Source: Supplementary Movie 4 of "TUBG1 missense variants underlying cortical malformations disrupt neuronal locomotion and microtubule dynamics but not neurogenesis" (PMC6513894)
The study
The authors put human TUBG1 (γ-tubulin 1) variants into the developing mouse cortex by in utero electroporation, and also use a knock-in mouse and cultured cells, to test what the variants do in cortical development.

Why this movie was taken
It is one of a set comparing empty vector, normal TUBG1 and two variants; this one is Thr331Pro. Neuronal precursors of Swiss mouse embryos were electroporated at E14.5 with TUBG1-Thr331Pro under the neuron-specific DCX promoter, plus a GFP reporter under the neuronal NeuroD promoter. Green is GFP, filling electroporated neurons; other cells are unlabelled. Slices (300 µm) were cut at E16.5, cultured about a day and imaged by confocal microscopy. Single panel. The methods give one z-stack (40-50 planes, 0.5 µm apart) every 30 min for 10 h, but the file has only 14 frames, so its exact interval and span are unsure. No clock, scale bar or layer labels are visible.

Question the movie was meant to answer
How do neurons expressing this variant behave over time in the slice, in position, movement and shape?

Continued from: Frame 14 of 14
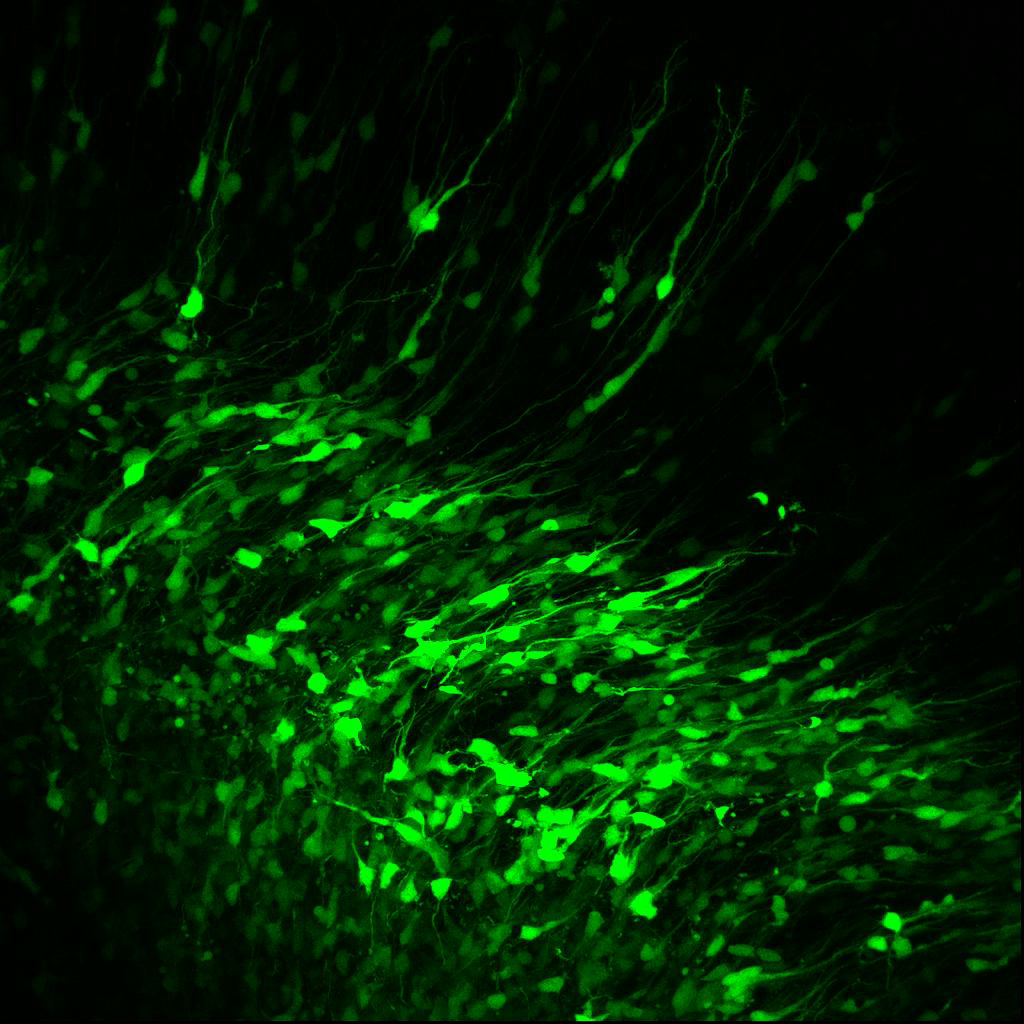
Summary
Newborn projection neurons travel from the deep germinal and intermediate zones toward the pia. They choose a leading process, then microtubules and motors pull the nucleus toward the advanced centrosome. γ-Tubulin helps nucleate those microtubules.

In this movie, most Thr331Pro neurons remain in the deep band, while a smaller bipolar group lies beyond it, probably in the cortical plate. Between frames 1 and 3 two outer neurons advance, a faint one by nearly two soma lengths and a bright one by about one; the bright one then rests, while the faint one creeps on to frame 14. From frames 4 to 9 a few deep neurons translocate while neighbours test and withdraw branches. Between frames 8 and 10 another outer soma draws into the swelling ahead of it, almost a soma length. A large multipolar neuron becomes smoother by frame 8 but never leaves, and bears short ragged processes again at frame 14; a second irregular neuron keeps a thick outward process its soma does not follow. One deep neuron probably advances at frames 10–11 and another moves slightly at the end. The overall distribution at frame 14 is much as it began. At 30 minutes per frame the span would be 6.5 hours, but this is unconfirmed.

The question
The movie partly answers it. In position, most neurons stay in the deep band (compare frames 1 and 14). In movement, most somata hold still, but complete steps occur in the outer territory (1–3, 8–10) and the deep band (4–9, probably 10–11). In shape, neurons can be multipolar or bipolar, extend long processes and switch between forms (frames 6–14).

These neurons therefore polarise, explore and sometimes translocate, but most do not travel during the movie. That could fit weak nuclear movement, but long pauses look the same. The companion movies do not settle it by eye: the empty-vector field has many more neurons beyond the deep band, whereas the normal TUBG1 field, like this one, starts with most neurons deep. Both also contain resting somata and forked leading processes. Field choice differs, so a defect needs tracking across several slices.

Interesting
First, two outer neurons carry a swelling ahead of the soma but end differently. One comes to rest just behind it, the two bodies still separate at frame 14; the other enters it between frames 8 and 10. The first could be a centrosome that advances without the nucleus, though a second cell is possible in either case; confidence is moderate for the movements and low for the cause. Label nucleus and centrosome and image faster.

Second, some resting outer neurons carry forked leading processes, clearest at frames 10 and 14. One apparent fan of several processes comes from two overlapping somata, so not every fan is one cell branching. Forks also occur in the empty-vector and normal TUBG1 movies, so they may be ordinary exploration or early dendrite growth. Count branches against controls and stain for maturation markers.

Third, movement differs greatly between neighbours. Because GFP comes from a separate reporter, variant dose may vary between cells, as may age or contact with radial glia. The variation is clear, but its cause is a guess. Tag the variant to relate its level to speed, and label the glia.

